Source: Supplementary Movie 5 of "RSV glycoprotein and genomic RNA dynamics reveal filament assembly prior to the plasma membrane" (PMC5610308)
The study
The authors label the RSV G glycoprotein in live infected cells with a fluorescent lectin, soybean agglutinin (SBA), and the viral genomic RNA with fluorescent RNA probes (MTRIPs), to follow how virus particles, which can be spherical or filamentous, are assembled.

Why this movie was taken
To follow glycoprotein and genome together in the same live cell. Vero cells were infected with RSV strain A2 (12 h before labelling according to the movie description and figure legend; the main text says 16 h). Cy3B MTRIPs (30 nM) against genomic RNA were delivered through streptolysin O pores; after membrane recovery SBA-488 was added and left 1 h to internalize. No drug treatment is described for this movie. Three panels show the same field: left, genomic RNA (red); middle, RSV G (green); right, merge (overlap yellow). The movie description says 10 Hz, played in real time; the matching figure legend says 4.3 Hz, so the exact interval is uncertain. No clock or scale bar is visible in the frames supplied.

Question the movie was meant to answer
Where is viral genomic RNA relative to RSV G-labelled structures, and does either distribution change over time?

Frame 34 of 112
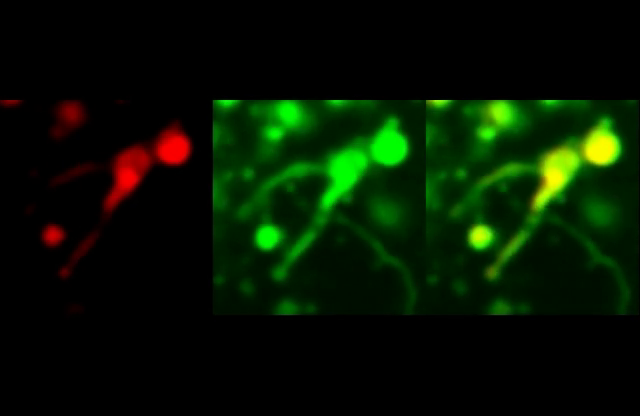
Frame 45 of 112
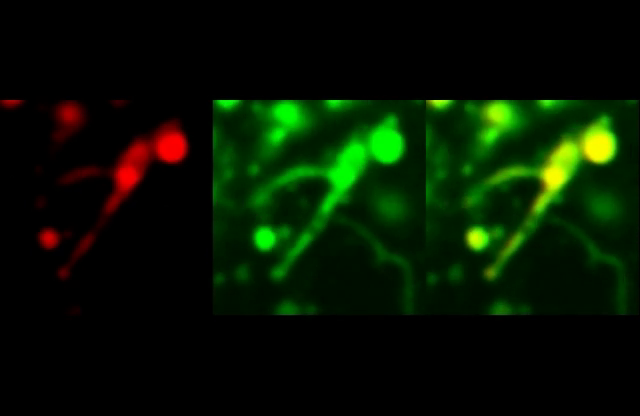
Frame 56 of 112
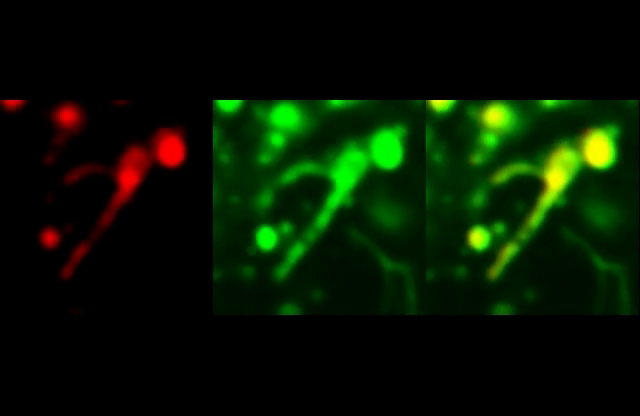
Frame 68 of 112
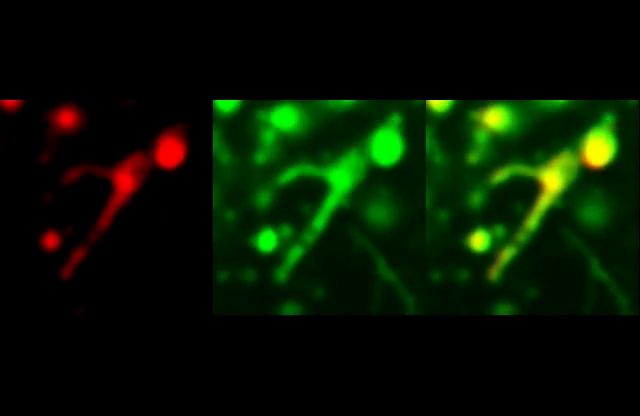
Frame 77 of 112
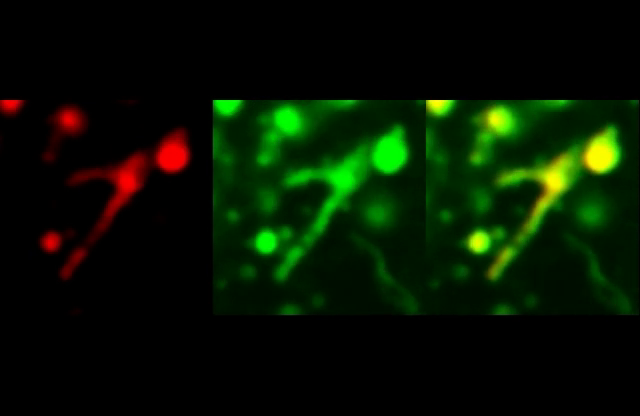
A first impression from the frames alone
A compact genome-rich body converts into a branched, genome-bearing filament system. Frames: a thick two-lobed body holding most local RNA in frame 1 becomes a tapered body by frame 34, a three-way junction by about frame 68 and a thin branched structure by frame 112. RNA appears in both arms as the body slims. Inference: the body could be a store that is tubulated under tension, or a bundle or coil of already formed filaments that unravels. The second would mean that 'inclusion-like' bodies seen at low resolution can be packed filaments. The movie shows the conversion in one structure within seconds but does not choose between these models.

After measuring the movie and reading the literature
Viral genome store drains into existing tubes
In the one structure filmed, a swollen body rich in RSV genome dims over seconds while two thin arms that were already attached to it gain genome signal, an event the source paper already reports and shows.

The first reader saw a compact, genome-rich body turn into a branched, genome-bearing filament system. In the one structure filmed, signal does shift from body to arms, but the branching is not new and the source paper already reports the event. Transfer itself is not proved: there is no depth information and the brightest pixels are clipped.

In frame 1 a bright two-lobed body sits at the base of two thin G-labelled arms, one running down to a blunt tip and one curving left. Both arms are present before most of the genome signal reaches them, although faint RNA is already in the left arm and at the lower tip. RNA rises in the lower arm from about frame 29 and in the left arm from about frame 32. By frame 68 the bright body area has fallen from 1135 to 712 pixels and body RNA by roughly a quarter. Displayed RNA over the whole complex stays within 532-567 units. A nearby vesicle keeps its brightness and background sharpness is flat, so a global focus or gain change is unlikely.

The lower arm fills with little tip movement until about frame 84. G rises in it too, about 1.6-fold, so this is not RNA alone entering an unchanged envelope.

Several measurements are weaker than this account would like. Body width hardly changes. Frame-by-frame body and arm changes anticorrelate only at r = -0.25, and a strict threshold test on the body fires only at frame 79. Another vesicle brightens about threefold, so local movement in depth is real. The late fall in the left arm as the lower arm brightens was measured in fixed boxes while both moved, so exchange between arms is not shown.

My preferred reading is a store partly emptying into existing tubes. An unravelling bundle should give new free ends or growing arms, and none are seen; sliding strands inside an arm remain possible. The mechanism is untested here.

None of the four other movies has an RNA channel. By eye, two show G-labelled bodies with moving tubes and the nocodazole movie shows none.

The paper states that genome moves within 30 s from a vesicle to a preexisting filament while the vesicle dims, and Fig. 9a shows this structure at three times. What is left is rough quantification and the G rise. The packed-filament idea appeared in nothing I could read, but two earlier papers by the group could not be opened.

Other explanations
1. Bundle or coil of preformed genome-bearing filaments that unravels (first reader's second model), about 10%. For: irregular two-lobed body, segmented signal in both channels. Against: no new free end or arm appears, lower tip nearly fixed while filling. Sliding of strands inside an existing arm is not excluded.
2. New tubulation under tension that makes the branches during the movie, about 8%. For: tapered body, G also enters the lower arm, tubes extend elsewhere (Movies 1 and 3). Against: both arms exist in frame 1; the left arm shortens late.
3. Tilt or overlap in depth, arms already loaded and coming into focus, about 15%. For: faint red in left arm and tip at the start, about 3-fold rise in the upper vesicle, weak body/arm anticorrelation. Against: lower arm is visible in G while RNA-poor, its red/G ratio rises along it, small vesicle steady.
4. Bleed-through, gain or display artefact, about 2%. Against: arms are green with little red at frame 1, and the control vesicle is flat.

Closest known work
Nearest, opened: PMC5610308 (source), same movie, same transfer from vesicle to preexisting filament with vesicle depletion. What is left: only the rough quantification and the accompanying G rise.
PMC9262236, passages opened: live GFP-N RNPs with Rab11/microtubule-linked directed motion; follows individual RNPs, and the passages read do not describe a body emptying into arms.
PMC6116276, passages opened: cryo-ET of straight, bent and branched filaments, concludes assembly at the plasma membrane; fixed, so no transfer.
Abstracts only: PMC5601476, PMC7512546 (inclusion bodies as viral factories, membraneless in the second), PMC5358342 (caveolae).
PMC1920244 and PMC3906890, earlier work of the group, could not be opened, so precedent there is unchecked.

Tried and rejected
Global focus jump at frames 29-31: not supported (steady small vesicle and background sharpness); local z movement remains possible. Gain or bleaching in red: total flat. Spliced frames: none. Came out against or uninformative: body/arm anticorrelation only r = -0.25, arm/left-arm r = -0.25, and body 5-SD test firing only at frame 79; body FWHM almost unchanged. Gap speed: dropped as a claim because the tracker jumped and channels disagreed. Exchange between arms: narrowed to a co-occurrence. First panel cropping failed and was redone. Movies 1-4 were judged by eye, not measured.

